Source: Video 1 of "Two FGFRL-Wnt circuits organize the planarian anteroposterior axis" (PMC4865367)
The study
The authors look for genes expressed in particular head-to-tail regions of the body-wall muscle of adult planarians (Schmidtea mediterranea, asexual strain), and use RNAi by feeding dsRNA to test what these genes do in tissue maintenance and regeneration. They include ndl-3, an FGF receptor-like gene, and wntP-2, a Wnt gene.

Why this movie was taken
It records live feeding behaviour in control, wntP-2 RNAi and ndl-3; wntP-2 double RNAi animals. The food is liver (the pink to red masses; the source of the colour is not stated). There is no fluorescent marker. A planarian normally eats with its pharynx, a long muscular tube in the trunk that extends through the mouth and connects to the intestine through the esophagus. The conditions appear to be shown one after another; a printed label in the last frame reads ndl-3; wntP-2 RNAi, with 4x, probably the playback speed. Time interval, total duration and scale are not given.

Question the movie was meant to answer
How do animals of each condition use the pharynx when offered food, and does this differ from controls?

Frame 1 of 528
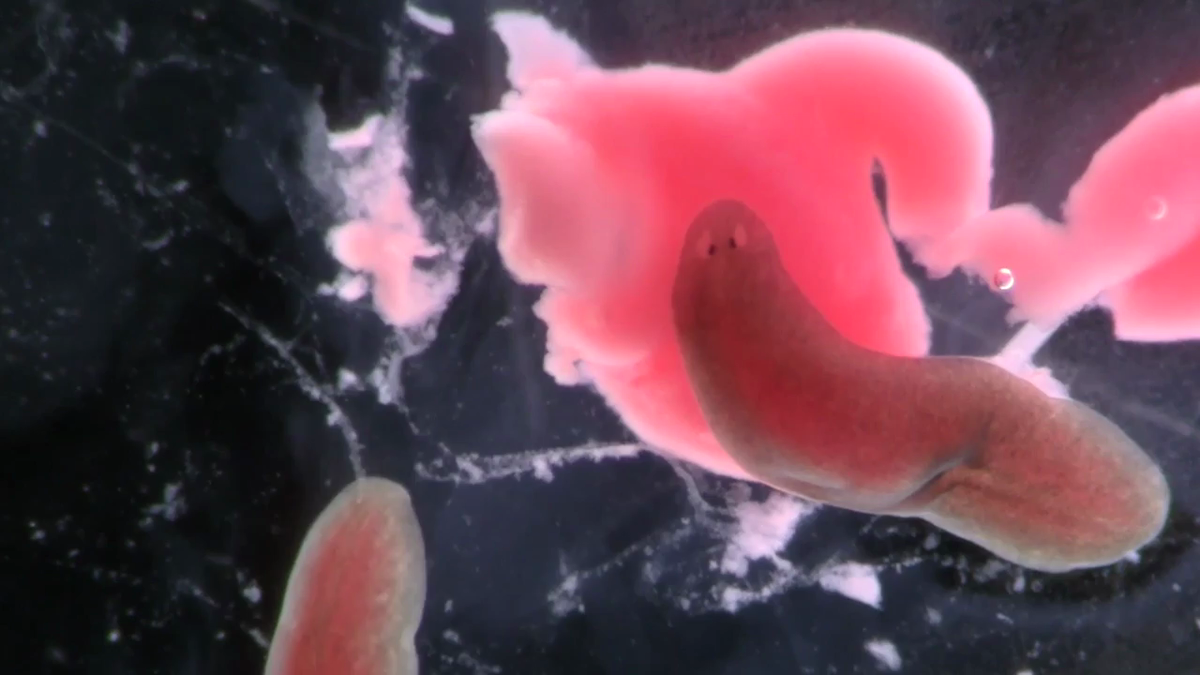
The planarian is feeding with its pharynx extended. Its head and front trunk lie on one mass of liver, while a pale, even-width tube leaves the right flank just behind mid-body and ends on a neighbouring lobe: almost certainly the pharynx, reaching out from a mouth hidden beneath the worm. The mouth is not in the head. It opens on the belly in the trunk, where a resting pharynx lies in a pouch; on sensing food this muscular tube pushes out and swallows by peristalsis (PMC3985184) into a gut with one anterior and two posterior branches. The two normally placed eyes, each a dark pigment cup beside an unpigmented patch, stay well away from where the worm is eating. The crease across the trunk shows body-wall muscle bending or twisting the animal around its anchored middle.

The second worm is away from the liver yet reddish along its core, so it has probably already swallowed food. Redness in the first worm's front is harder to read, because liver beneath it may show through.

In other work, body-wall muscle expresses regional signals, including Wnts and FGF receptor-like proteins (PMC4101538), that guide where stem-cell progeny build organs. Knocking down wntP-2, alone or with ndl-3, tests whether these genes keep the trunk and its feeding organ properly patterned. This segment is unlabelled; coming first, it is probably the control.

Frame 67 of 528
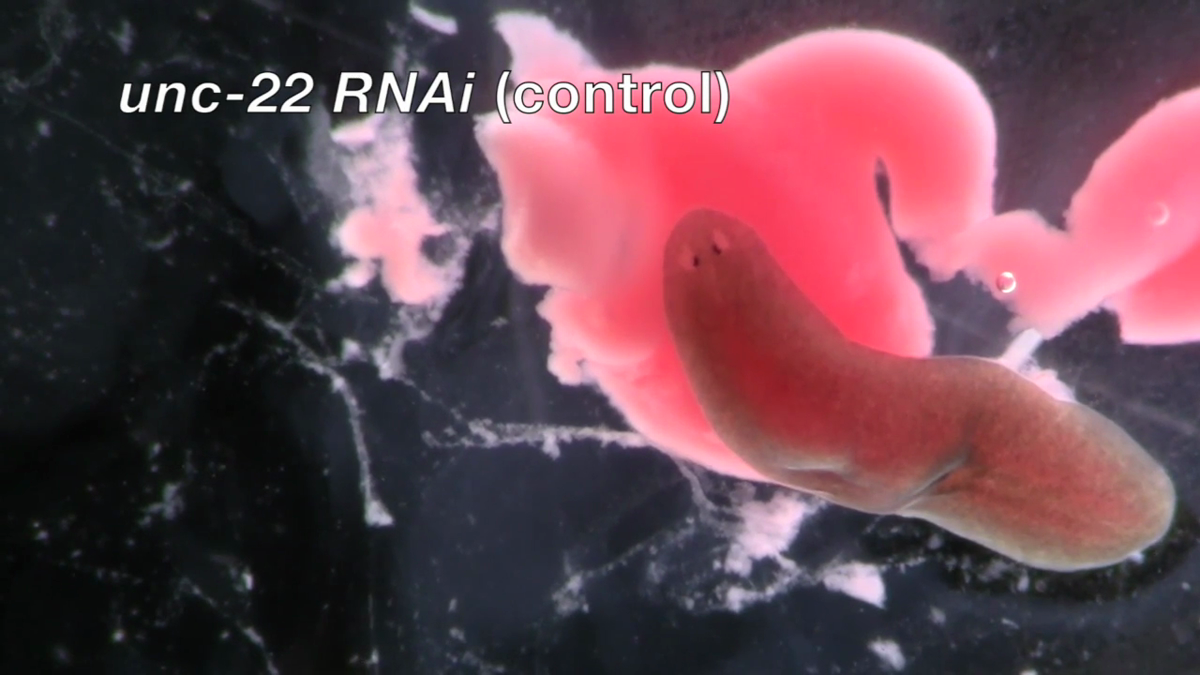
The label confirms that these are controls: unc-22 is a C. elegans muscle gene, and its dsRNA is a common planarian control because it has no intended target in the worm. The feeding animal keeps its single visible pharynx on the liver lobe beside its right flank. The tube's exposed part slims slightly but holds its place and pose, and no food-coloured pulse can be followed along so short a stretch. Trunk and tail hardly move while the head swings slightly to one side late in the interval, so body-wall muscle steers the front end while the middle stays anchored by the inserted pharynx and probably by ventral adhesion.

The second worm leaves with its tail trailing, drawing out a strand of debris that then comes loose, probably stuck by the worm's mucus. Its smooth withdrawal suggests gliding on ventral cilia, although only the tail is seen. The tail's red core inside a pale rim supports food in the posterior gut branches, so this control had probably eaten and moved off.

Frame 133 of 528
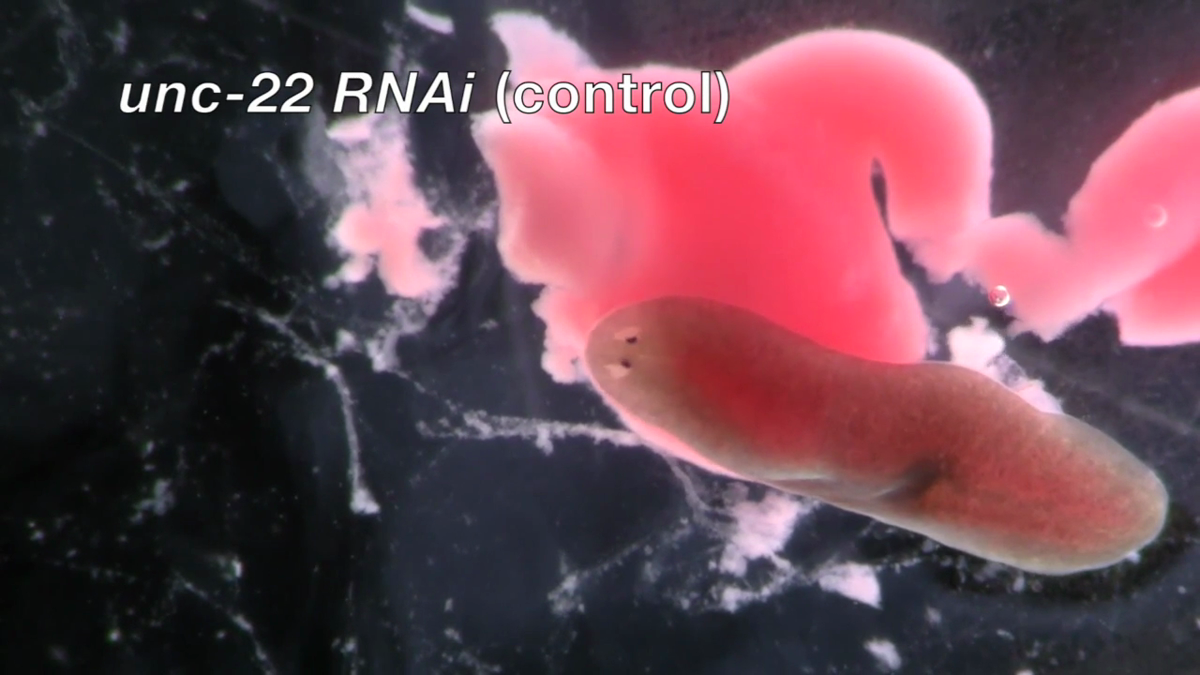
The control worm lets go of one bite and begins to redirect its pharynx. The tube holds the liver lobe for much of the interval, then its end widens and frays into lobes as it comes away from the food, probably the muscular rim opening and peeling off. By the end it is free of the lobe and has shortened into a broad pale bulb at the right flank, with a shred of food on its tip. Longitudinal muscle of the tube probably does the shortening.

At the same time the front end swings toward the worm's own left, slowly and then faster, straightening the bent body and carrying the eyes to the edge of the liver, while the middle and rear keep almost their place. The worm still pivots on its trunk as the pharynx loses its grip, so ventral adhesion must hold it at least in part. Left-side longitudinal body-wall muscle is probably shortening as the right side relaxes, since the crease on the left flank deepens.

The tail lies clear of the liver yet stays red and faintly streaked along its core, so this worm has very likely swallowed food into its posterior gut branches. No clear increase in gut filling can be read over this interval.

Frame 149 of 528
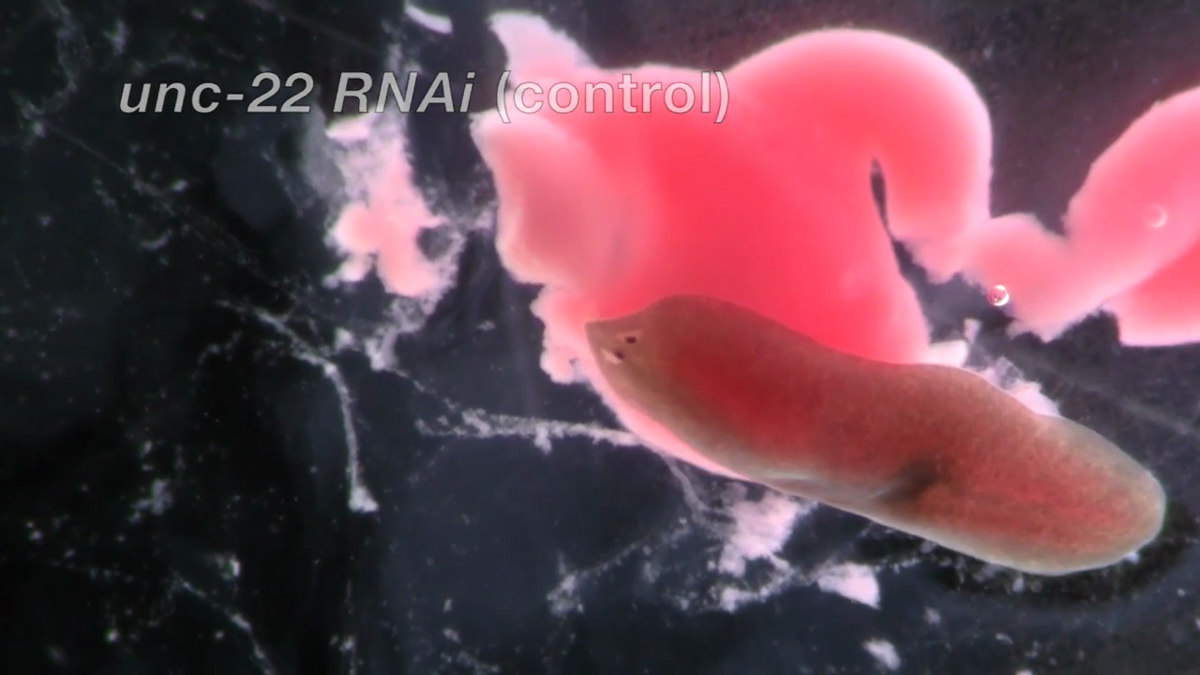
The control worm swings its freed pharynx forward to a new piece of food. The pale bulb at the right flank narrows and bends toward the head, quickly at first, until its end meets the main liver mass on which the head lies; it then stays almost still, lying between flank and food. Muscle on one side of the tube probably shortens to bend it. A shred of liver left at its tip stays behind. The trunk hardly moves, so the tube is redirecting itself while its base keeps its place under the body. Whether swallowing has restarted cannot be seen, because the new contact lies against the liver.

The head changes shape without going anywhere. Its rounded front becomes pointed at the right corner, and its left margin draws in close to the left eye. Body-wall muscle is probably curling or lifting the head edge, perhaps as the worm probes the liver, while the rest stays anchored. Red in the gut region does not clearly increase.

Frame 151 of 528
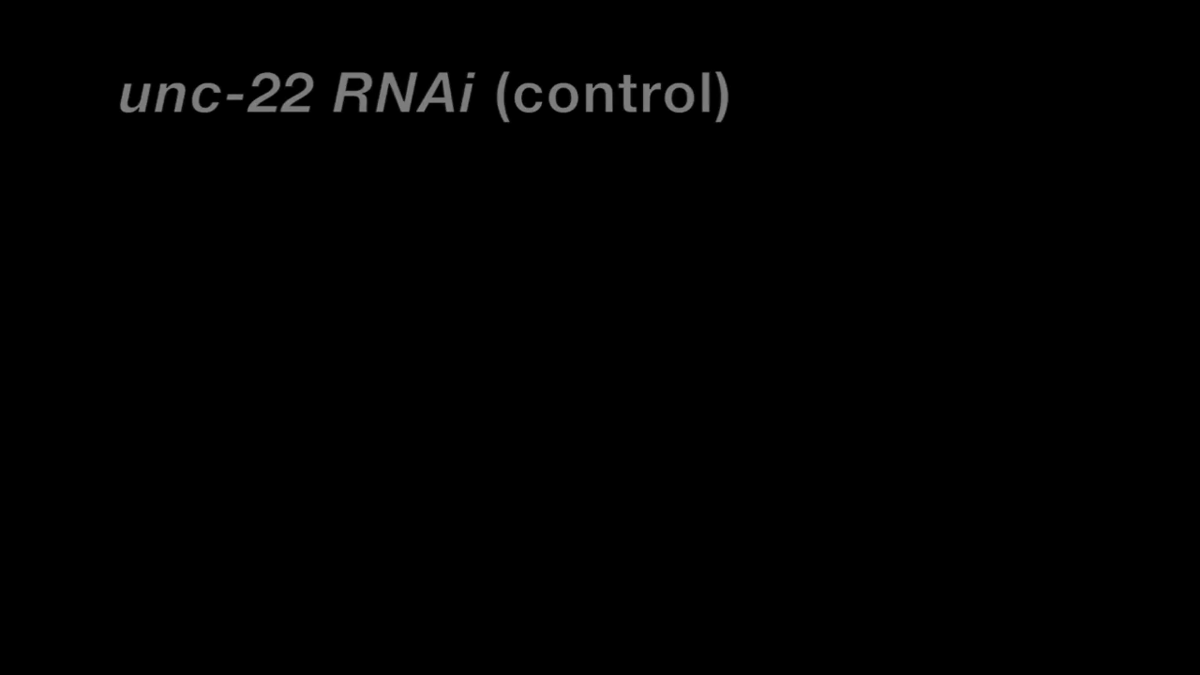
No animal is visible now, because the control clip has cut to a blank title while the label fades; the worm did not stop or leave, and nothing biological can be read from this interval.

When last seen, the control worm had let go of one liver lobe and bent its pharynx forward onto the main mass, with its trunk held in place. Food colour in the tail, clear of the liver, points to a working route from mouth through pharynx to the posterior gut branches. Only one tube was ever exposed, leaving the body just behind mid-trunk, as normal anatomy predicts, although its mouth stayed hidden.

That sets the baseline for the RNAi animals that probably follow: one tube that grips, flares, releases and re-aims. If wntP-2, alone or with ndl-3, normally limits where trunk organs form, knockdown could misplace or add mouths or pharynges, and the test would be whether any such tube extends toward food and swallows it.

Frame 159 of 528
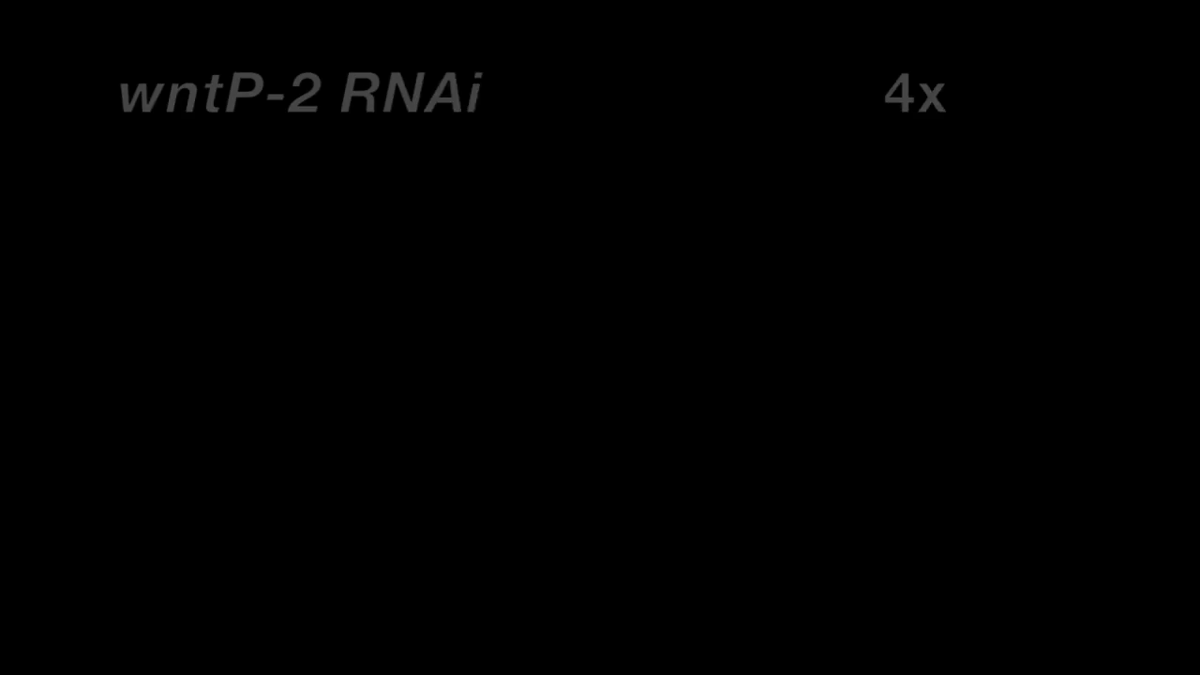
No animal is visible yet: the title names the next worms as wntP-2 RNAi, so knockdown of the Wnt gene alone comes before the double knockdown.

These worms took up the dsRNA by eating it, so they had a working pharynx at least when treatment began. The dsRNA should deplete wntP-2 mRNA, which in other work is made mainly by body-wall muscle in the posterior, and so weaken the signal that tells stem-cell progeny which trunk or tail region they are in. Because planarians constantly replace their cells, even an uninjured adult could then build organs in the wrong place. Other studies of this gene report extra mouths and pharynges behind the original, so the trunk and tail are where to look.

The 4x probably means sped-up playback, and the fading control title carried no such mark, so pharynx or body speeds should not be compared directly between the two clips.

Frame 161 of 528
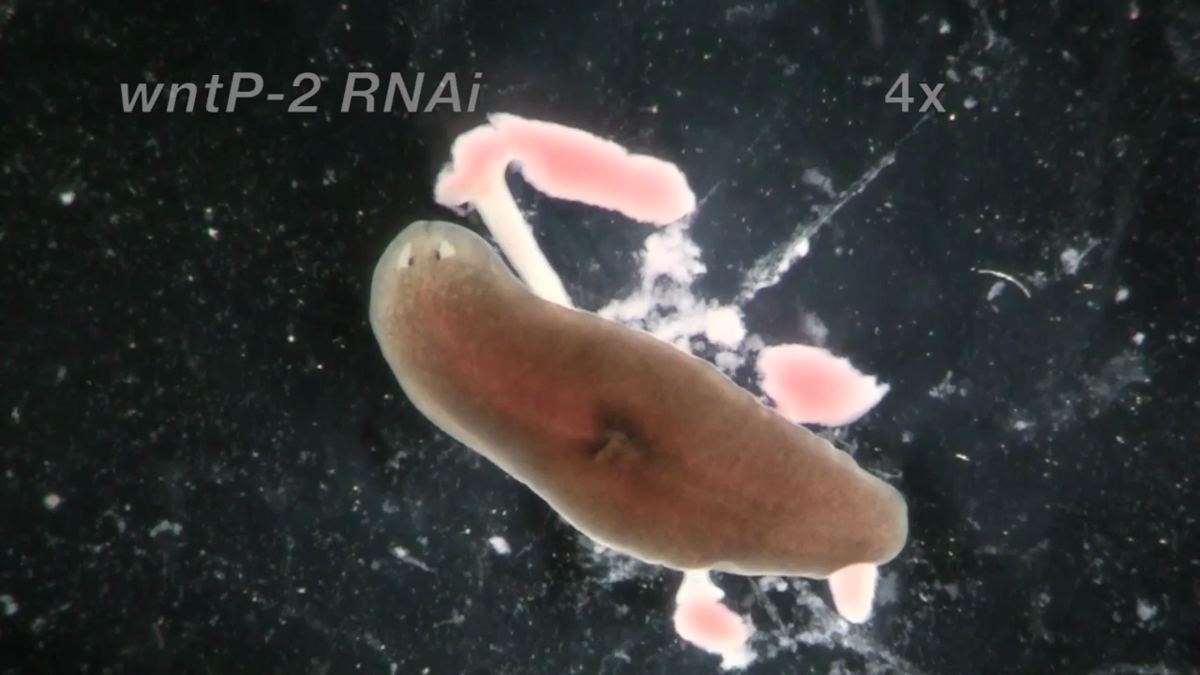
The wntP-2 RNAi worm has a pharynx extended onto food: a smooth, pale, even-width tube emerges from under its right flank and meets a liver piece beside the head. Its base is hidden, but a tube reaching forward from a mid-trunk mouth would fit. It is longer in view than the control's tube was, and it shows that this pharynx, probably the original one, can still find and engage food. Pumping cannot be judged, because the worm barely changes over these first two frames.

Farther back on the left side, a short pale neck joins the body margin to another liver piece, and a pale-tipped cone projects near the tail. Either could be the end of an extra pharynx, as posterior duplication predicts, but liver scraps caught beneath the worm would look similar. Independent extension or bending would tell them apart.

The dark mid-trunk patch with a tan centre may mark the pharynx pouch or a local body-wall defect. The two eyes and rounded head look normal, so any patterning change is not obvious at the front.

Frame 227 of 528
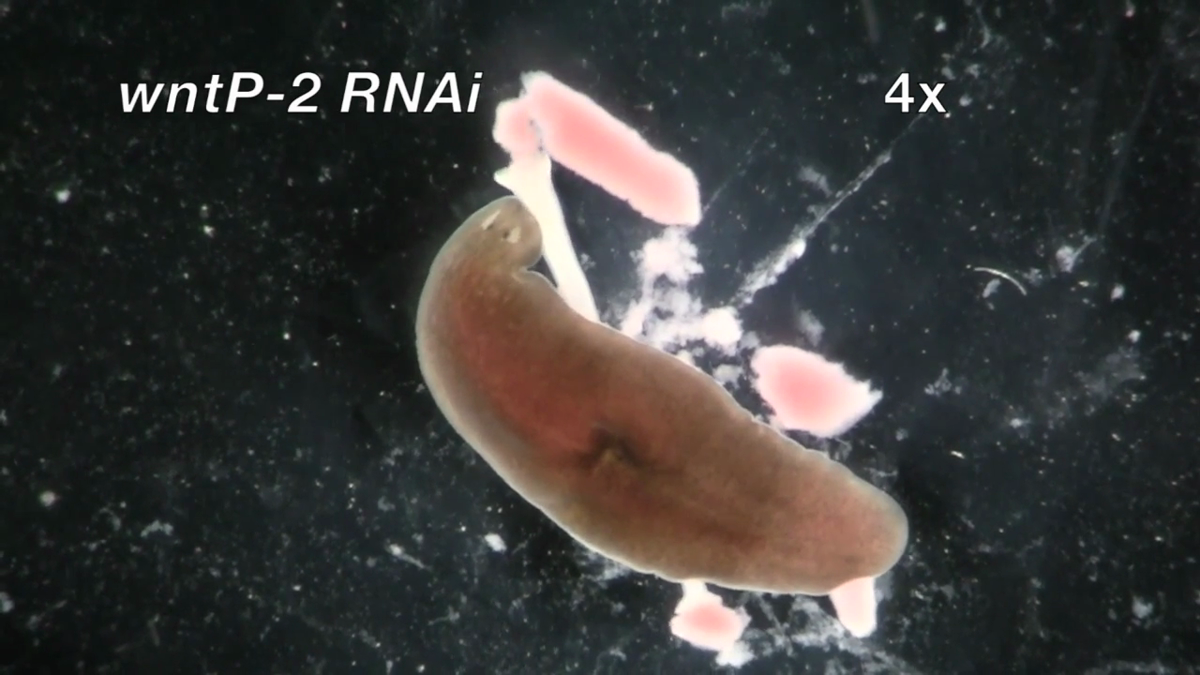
The wntP-2 RNAi worm swallows through its forward pharynx. Early in the interval the pale shaft turns faintly pink at the food end, and the tint moves toward the body and fades, at least twice in succession, as expected of pieces of liver carried down the tube by peristalsis. The colour is weak, but its travel in one direction makes swallowing the best reading. Later the shaft stays pale. The tip now works deeper into the food: a cleft opens between the small plug it grips and the larger liver piece, and the tip spreads into a pale flare with a pointed lobe to one side, the muscular rim opening around the plug.

The head bends toward its right, slowly then faster, until it lies against the pharynx. A deepening notch behind it suggests right-side longitudinal muscle is shortening, while the tail holds its place.

The left-flank neck remains at the body margin with its liver piece, changing only a little in length and width, and the cone near the tail mostly moves with the body. Both could be extra pharynges gripping food, but trapped liver would also be carried along. The dark mid-trunk patch keeps its place in the body, so it is part of the worm.

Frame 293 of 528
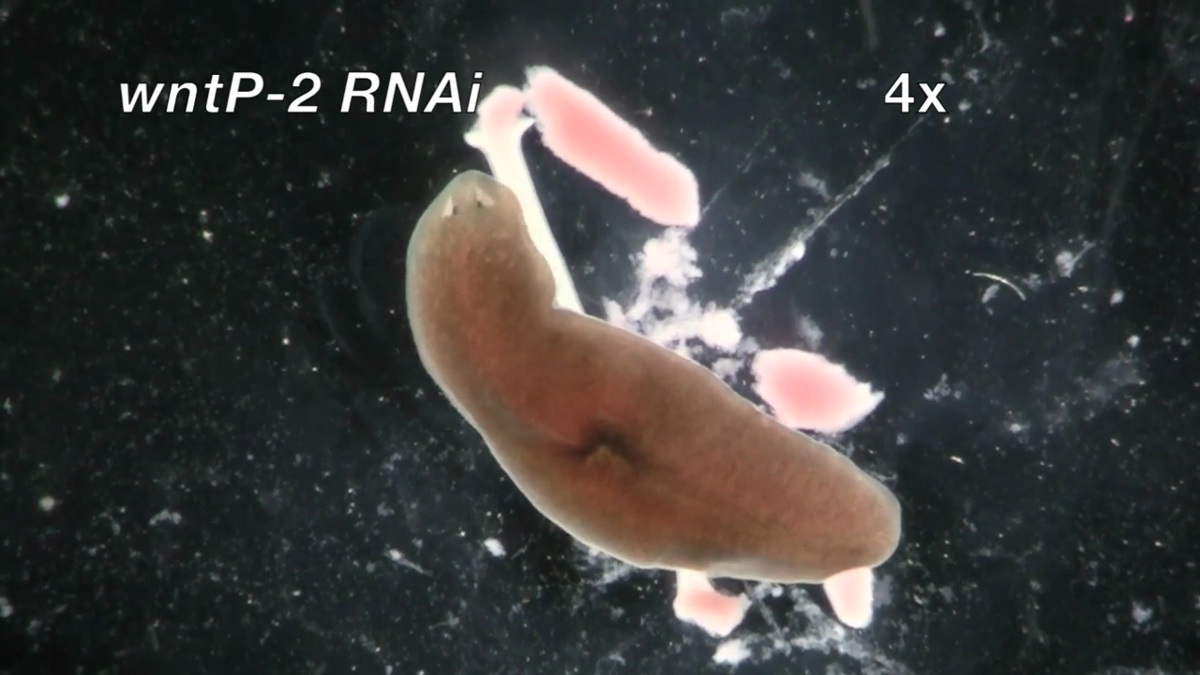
The wntP-2 RNAi worm now swallows through a second pharynx. The neck at its left flank is a hollow-looking pale tube with liver at its end. Food colour moves up it from the liver to the body margin and the tube then pales from the food end; a second, slower pulse follows. Next the liver piece tears free of the debris that held it and is hauled against the body, before the tube partly lengthens again. Directed transport and an active pull are the work of pharyngeal muscle, which a passive strand of trapped food could not do. Two feeding tubes at once, the extra one in the rear half of the body, fit loss of wntP-2's posterior patterning signal. The cone near the tail shows no such behaviour and remains unresolved.

The forward pharynx stays on its food while body-wall muscle swings the head independently. The head first slides across the shaft, hiding its middle, then straightens toward the worm's left, fastest at the end, and uncovers an intact tube, so the pharynx runs beneath the head. Its tip stays spread in two lateral lobes around the plug, an opened muscular rim rather than stretched liver. No food is seen passing along its visible parts in this interval.

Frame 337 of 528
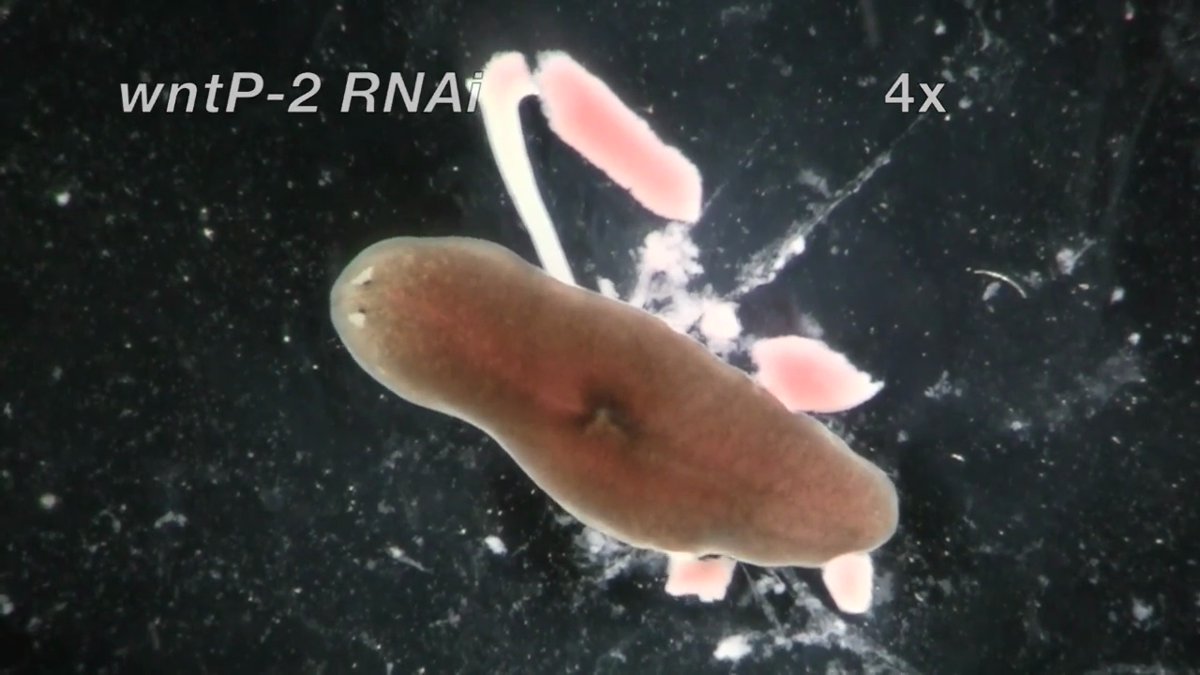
The wntP-2 RNAi worm keeps both pharynges on food while its head swings steadily toward its left and the bent front end straightens. The notch on the right flank smooths out as the right-side longitudinal muscle probably relaxes and lengthens. The forward pharynx now curves as an exposed tube well clear of the head. Its flared rim closes in around the small liver plug, which looks smaller than before, and almost touches the larger piece, so its muscle is probably extending and working the food into the opening. The caption covers part of the tip, and no bolus travels down the shaft.

The left-flank pharynx lengthens a little, draws its liver against the body, lengthens again, then pulls it in once more. The food moves toward and away from the margin by itself while the cone near the tail mostly moves with the body, as expected of a tube that shortens and relaxes repeatedly.

A red axis runs through the front trunk, away from any liver. It probably marks food in the anterior gut branch, but it does not deepen over this interval, so much of it may have been swallowed earlier.

